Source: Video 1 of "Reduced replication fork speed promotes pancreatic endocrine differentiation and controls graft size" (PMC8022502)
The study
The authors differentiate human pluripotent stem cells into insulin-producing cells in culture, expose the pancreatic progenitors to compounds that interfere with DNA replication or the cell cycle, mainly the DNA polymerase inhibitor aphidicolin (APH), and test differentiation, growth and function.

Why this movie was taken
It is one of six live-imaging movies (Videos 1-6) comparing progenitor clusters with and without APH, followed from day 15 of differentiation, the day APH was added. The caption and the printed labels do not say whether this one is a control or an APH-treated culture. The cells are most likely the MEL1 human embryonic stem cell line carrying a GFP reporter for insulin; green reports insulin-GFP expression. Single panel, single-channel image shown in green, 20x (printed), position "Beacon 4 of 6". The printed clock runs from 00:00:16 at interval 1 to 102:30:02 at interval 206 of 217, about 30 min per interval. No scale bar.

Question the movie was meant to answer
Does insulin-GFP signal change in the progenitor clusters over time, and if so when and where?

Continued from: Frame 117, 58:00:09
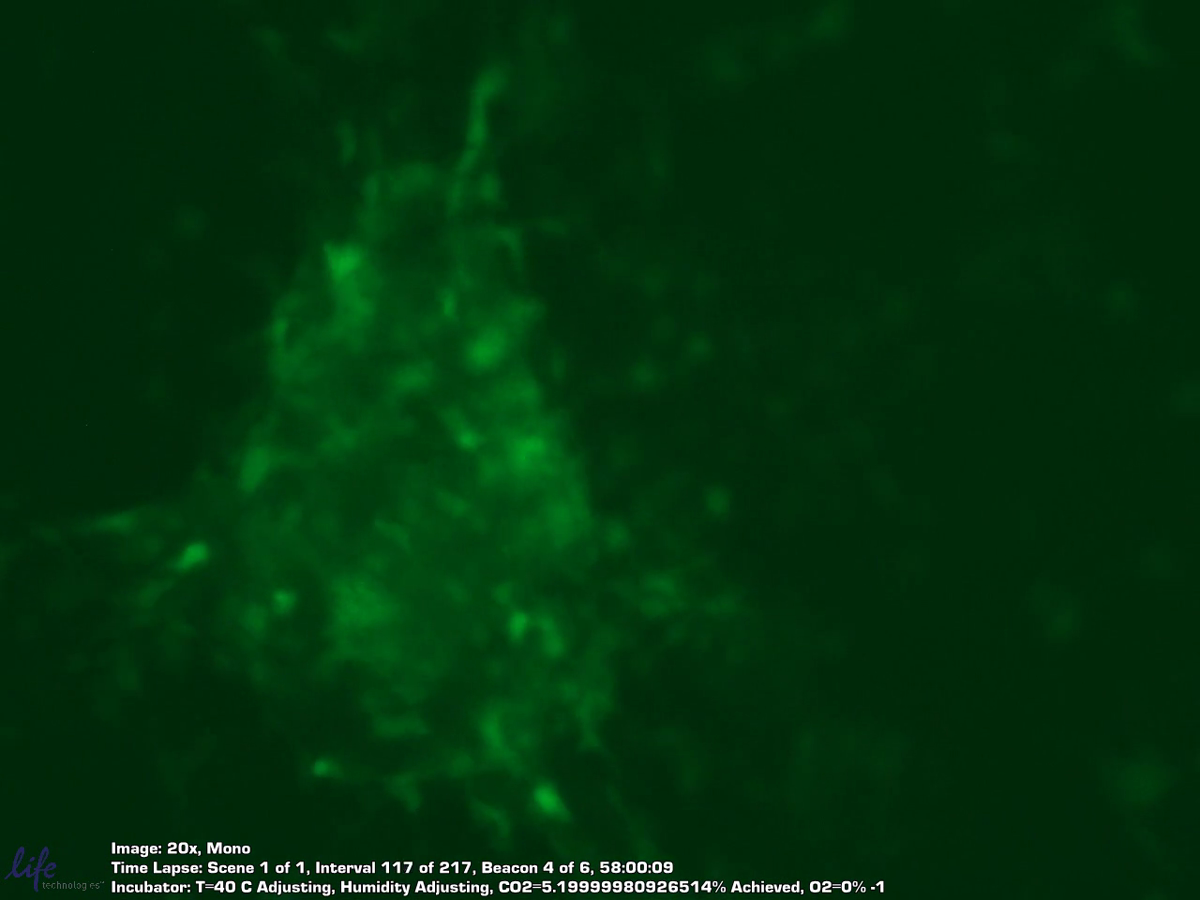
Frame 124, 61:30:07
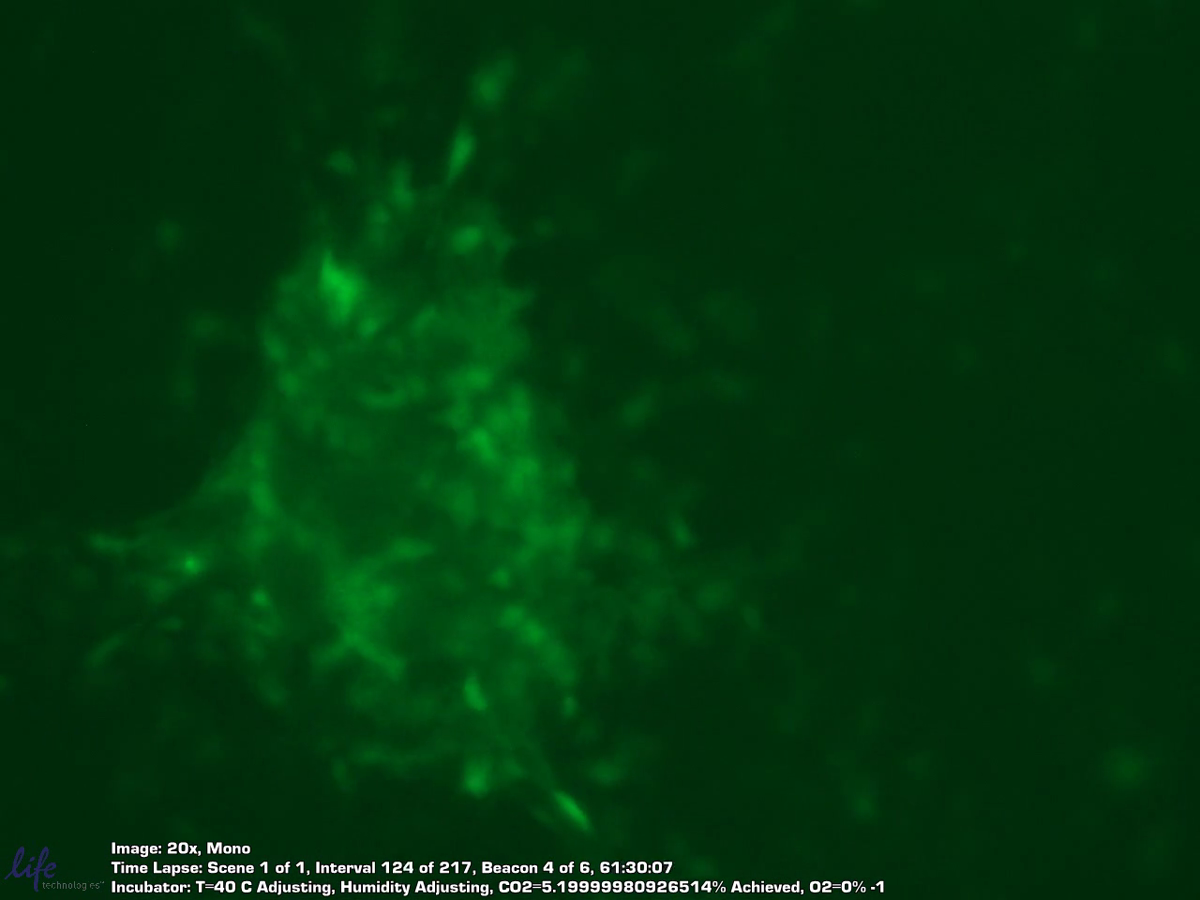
The insulin-GFP tissue now shortens mainly from its upper end, with little further narrowing. The bright upper cell moves down and becomes pointed, and the upper border follows, leaving several positive cells outside it. Above them, the thin strand resolves by about 60 h into a spindle-shaped body with a rounder one beyond. I read it as one stretched cell, but it may have been two in series; no division is seen.

The lower-flank link has not given way, as I suggested: by 61 h the margin sweeps in a continuous curve out to the outlying cells, so the tissue is probably still pulling on them. The lowest bright cell no longer moves inward; it stretches into a spindle aimed at the tissue and shifts slightly outward, as if tethered at both ends.

Inside, insulin-GFP is stronger along the flanks than in a dimmer central zone, perhaps uncommitted cells or a region out of focus. Persistent cells brighten little, so this looks like rearrangement more than new commitment.

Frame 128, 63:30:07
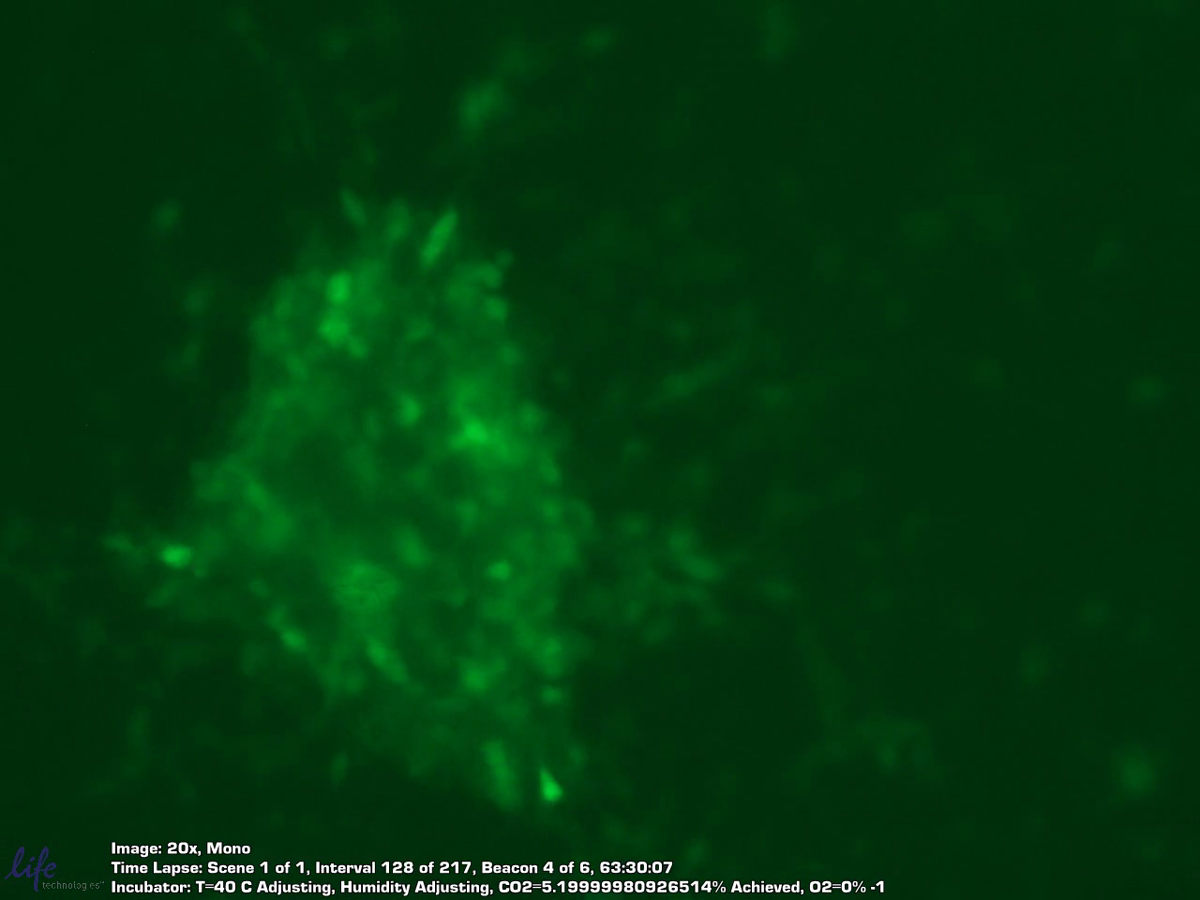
The insulin-GFP tissue is drawing its outlying ends in, probably because some attachments have yielded. At the top, the spindle-shaped cell is pulled down into the border while the rounder body beyond moves little, so the gap between them widens. They were therefore probably two cells in series rather than the one stretched cell I favoured, or else a connection too thin to see has broken. At the bottom, the tethered spindle moves up and inward and shortens to a compact wedge. On the lower flank the long curved link is lost: the margin bulges outward at mid-height and becomes a straighter edge below.

Inside, more compact insulin-GFP cells resolve, some in the formerly dim centre, so that zone was not wholly uncommitted. Rounding and better focus could explain this. The bright upper cell elongates, pinches at its middle and resolves by 63.5 h into two touching bodies. This could be a division, but two overlapping cells separating seems likelier.

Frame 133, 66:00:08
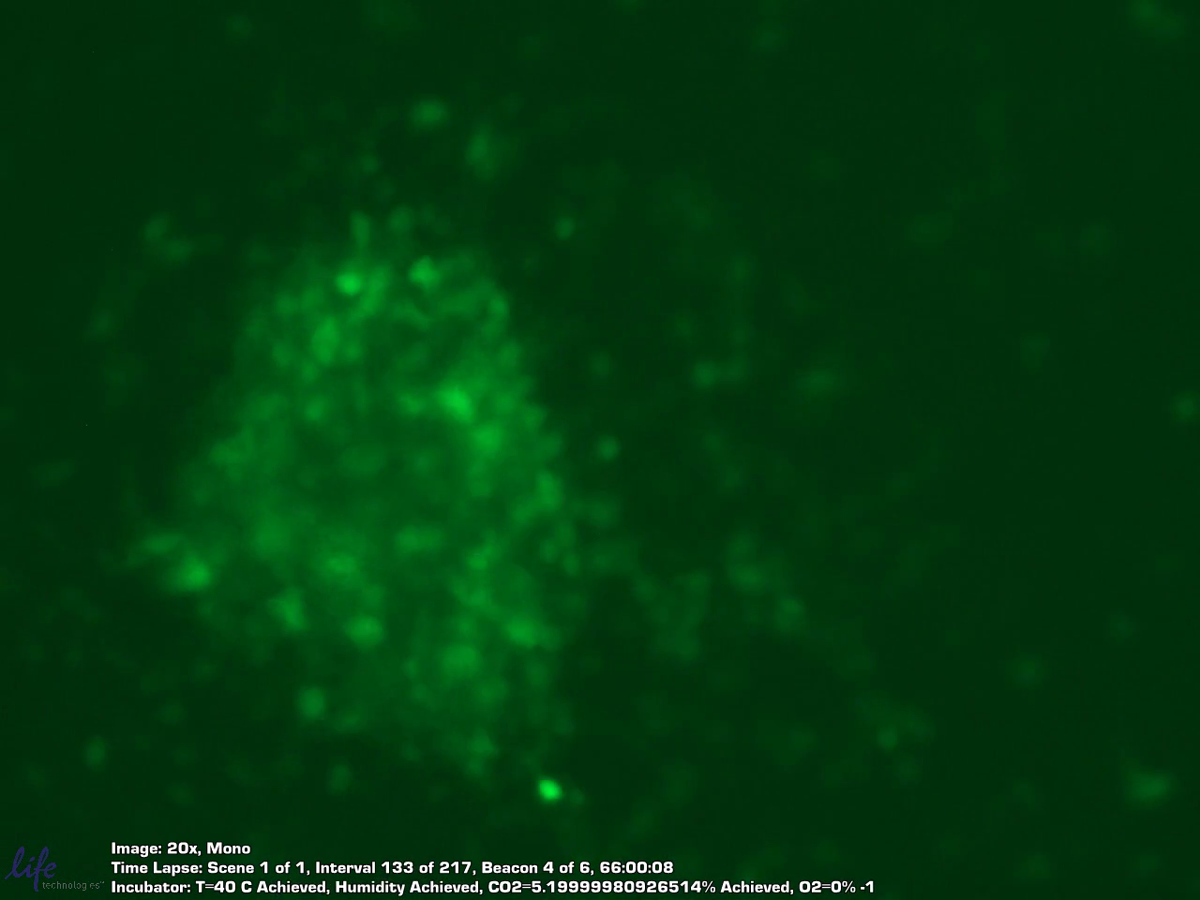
The insulin-GFP tissue is becoming a more compact, rounded aggregate as it pulls away from its remaining outliers. It shortens from both ends with little further narrowing: the bright cell at the upper border moves inward and rounds up, and spindles on the lower flank move up and shorten. This fits adhesion and contraction drawing cells in as weak attachments yield.

The lowest bright cell was not being drawn in, as I suggested. It stays almost still while the tissue recedes, trailing a thin process toward it until about 65.5 h, then is a compact body with no visible process at 66 h. That tether probably broke or retracted. A small positive body also leaves the upper flank and moves outward, perhaps a migrating cell or one being shed; death cannot be judged.

The two upper bodies move slightly farther apart and brighten unequally, leaving division unproven. Insulin-GFP barely rises overall, so sharper spots reflect rounding or focus at least as plausibly as new commitment.

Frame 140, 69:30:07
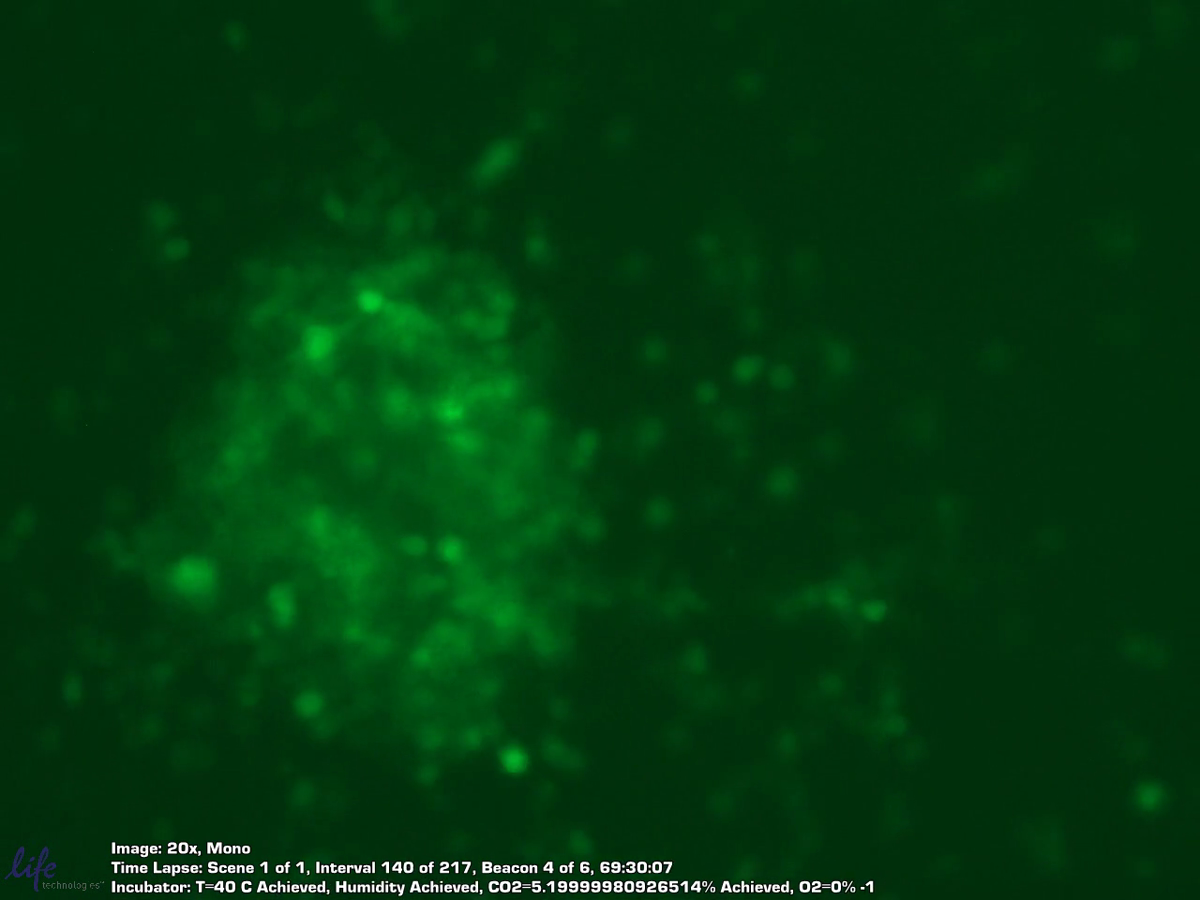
The insulin-GFP tissue largely pauses its contraction while its cells keep rearranging: the upper border settles slightly inward, but both flanks hold. Contraction and remaining attachments may be near balance.

The lowest bright cell was not simply cut loose, as I suggested. By 68 h it is a teardrop pointing toward the tissue, and between 69 and 69.5 h it shortens into a rounder body clearly nearer the border. It probably kept or regrew a process and pulled itself in.

Inside, a central cell rounds into a sharp, bright body by 68 h, shows a small companion at 68.5 h, then dims and spreads. Transient rounding, division, blebbing or overlap could explain this. Near one upper margin, positive cells form a ring around a dim centre, perhaps a small lumen, fold or GFP-negative cells.

More rounded positive cells become distinct outside the tissue. Because tissue detail blurs as they sharpen, focus may explain this as well as new commitment; overall insulin-GFP shows no clear rise.

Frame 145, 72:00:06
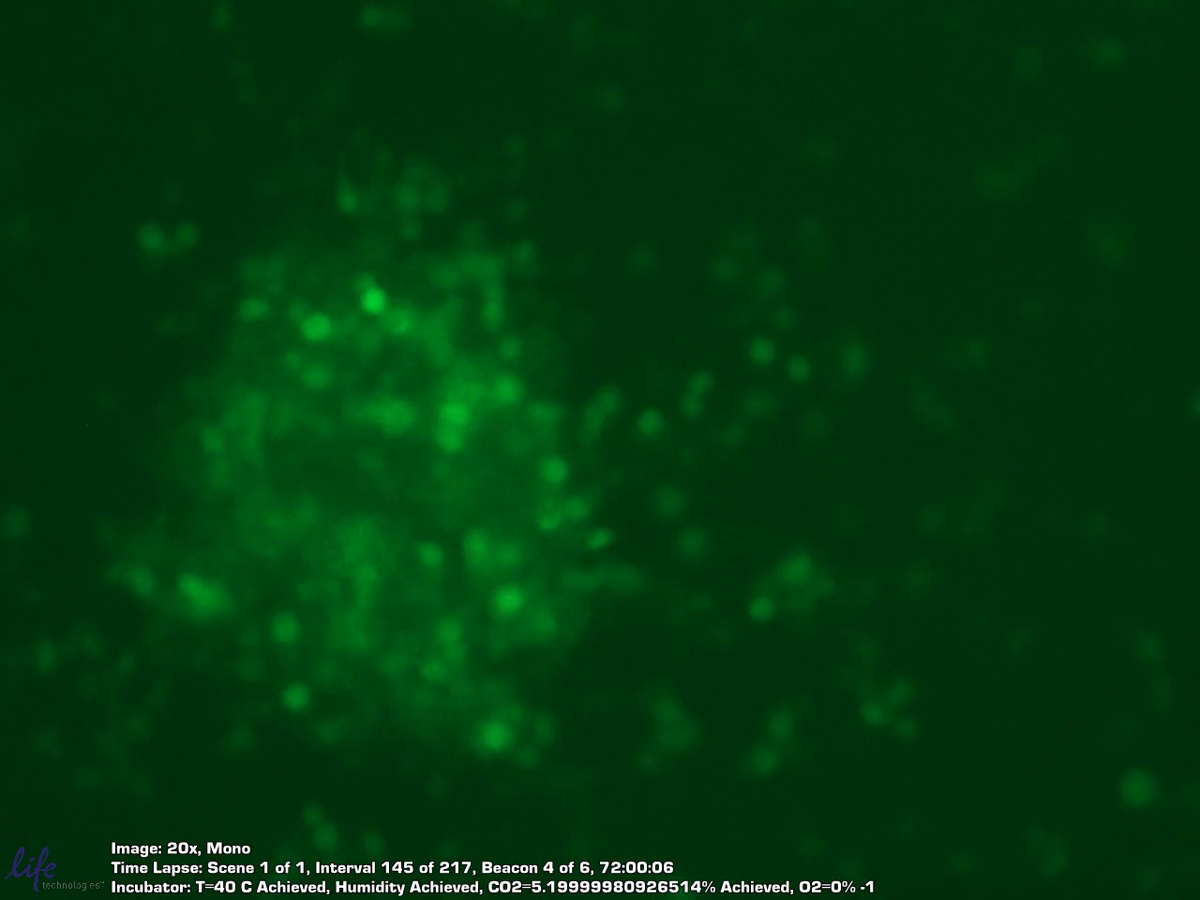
The insulin-GFP tissue hardly contracts further, but its attached cells shorten and its edge loosens. The lowest bright cell moves up to the lower border and broadens there, supporting the idea that it was reeling itself in. Beyond the opposite flank, a positive strand collapses into a compact cluster nearer the tissue within half an hour and then roughly holds position, the fast-then-still behaviour expected when a stretched cell or group loses its outer hold.

Above the upper border, an elongated positive cell rounds up by 70 h, stays round until 71.5 h and is absent at 72 h. Detachment, perhaps with death, or loss of focus could explain this; no daughters appear.

After about 71 h, separate round cells resolve along one flank, as if adhesion there is weakening, although focus may contribute. The ring near the upper margin is no longer distinct, so a stable lumen is unlikely. Individual cells sharpen inside, but overall insulin-GFP shows no clear rise, giving little evidence of new commitment.

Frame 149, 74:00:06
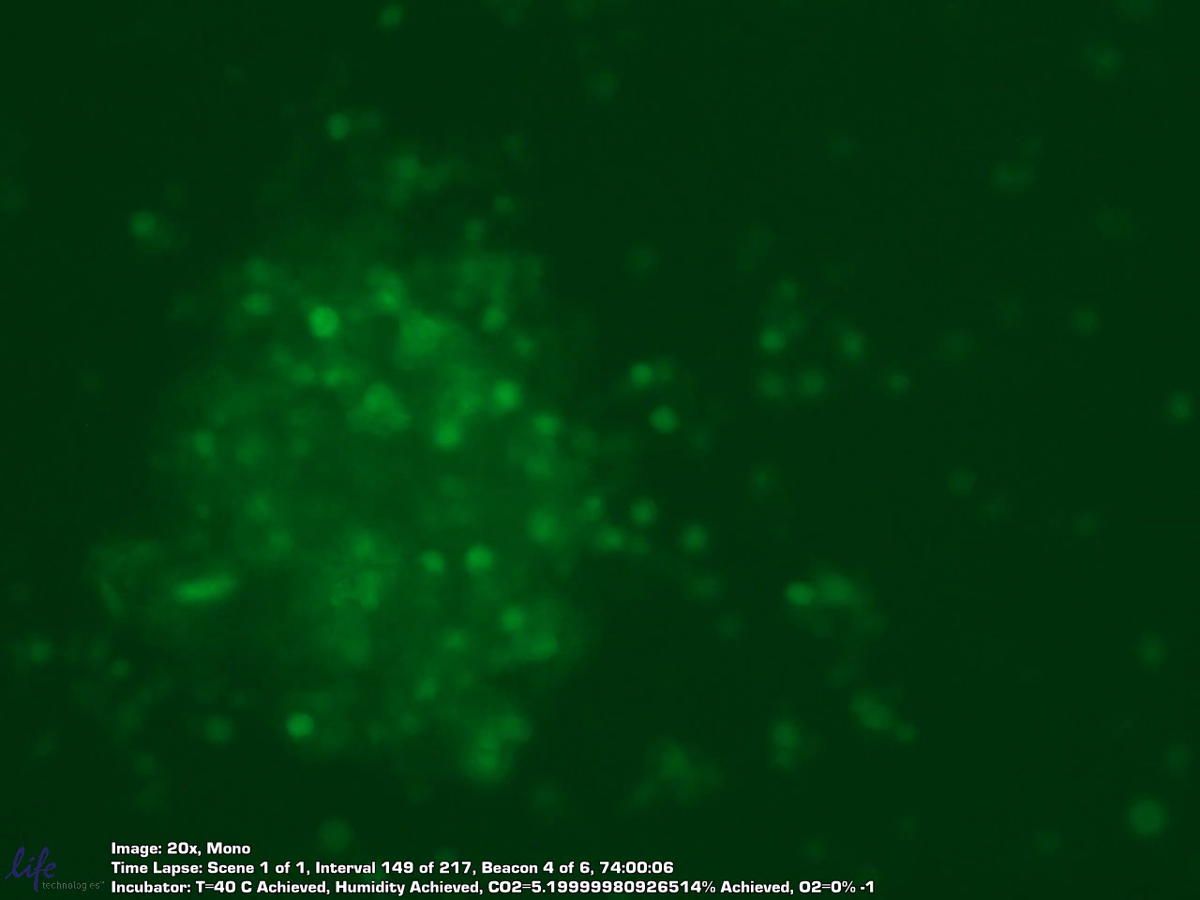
The insulin-GFP tissue no longer pulls in, its edges loosen as positive cells move outward, and its total signal begins a clear fall. The clearest mover is a cell above the upper border. At 72 h it has a thin process pointing away from the tissue, and it then travels that way by two to three cell widths in two hours, ending as a compact body. Steady movement behind a process suggests active migration, not passive shedding. Nearby outliers shift the same way, a pair beyond one flank moves outward, and the lowest tissue cells slip outward too. Weaker cohesion or lower tension could allow this; neither is measured.

The cluster I described as having lost its outer hold narrows into a bright spindle, so part of it is probably still attached or spreading again.

Just outside one flank, an elongated positive body resolves into two round ones by 72.5 h. Division or separation of overlapping cells could explain this, and one soon fades. Inside, some cells round up while others dim. The field loses about a sixth of its insulin-GFP within these two hours, more than the few cells leaving the tissue can explain, so GFP is probably being lost from cells within it.

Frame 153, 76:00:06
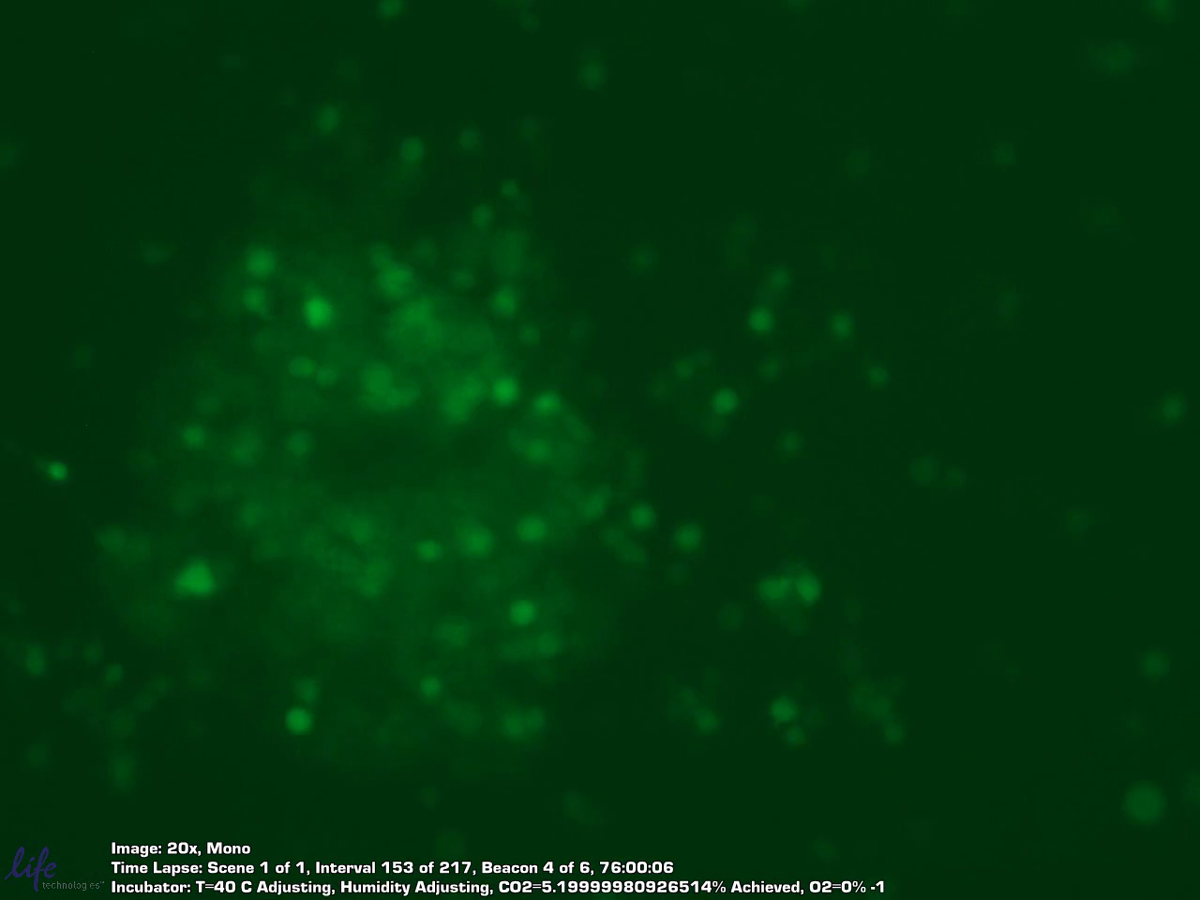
The insulin-GFP tissue is losing signal quickly: the field's total falls by about a fifth in two hours while a dim zone opens across the tissue's middle. The zone darkens from about 75 h without its borders clearly moving apart. Defocus spreads light but does not remove it, so the falling total points to GFP lost from cells, by leakage, death or detachment, with thinning or rearrangement shaping where the gap appears.

Cells are also exchanged at the edges. Beyond one flank, a positive cell stretches outward at 74.5 h, then rounds and ends about two cell widths farther out, which supports active migration. Above the upper border, a loose clump resolves into separate round cells. Movement is not only outward: a bright cell enters the view on the opposite side by 75 h, advances toward the tissue until 75.5 h, then pauses with a thin process trailing behind. It arrives already positive, so local gains need not mean new commitment.

The bright spindle shortens to a compact wedge, so its stretching was reversible. The lowest tissue cells shift back inward, so the outward slip I described there did not last.

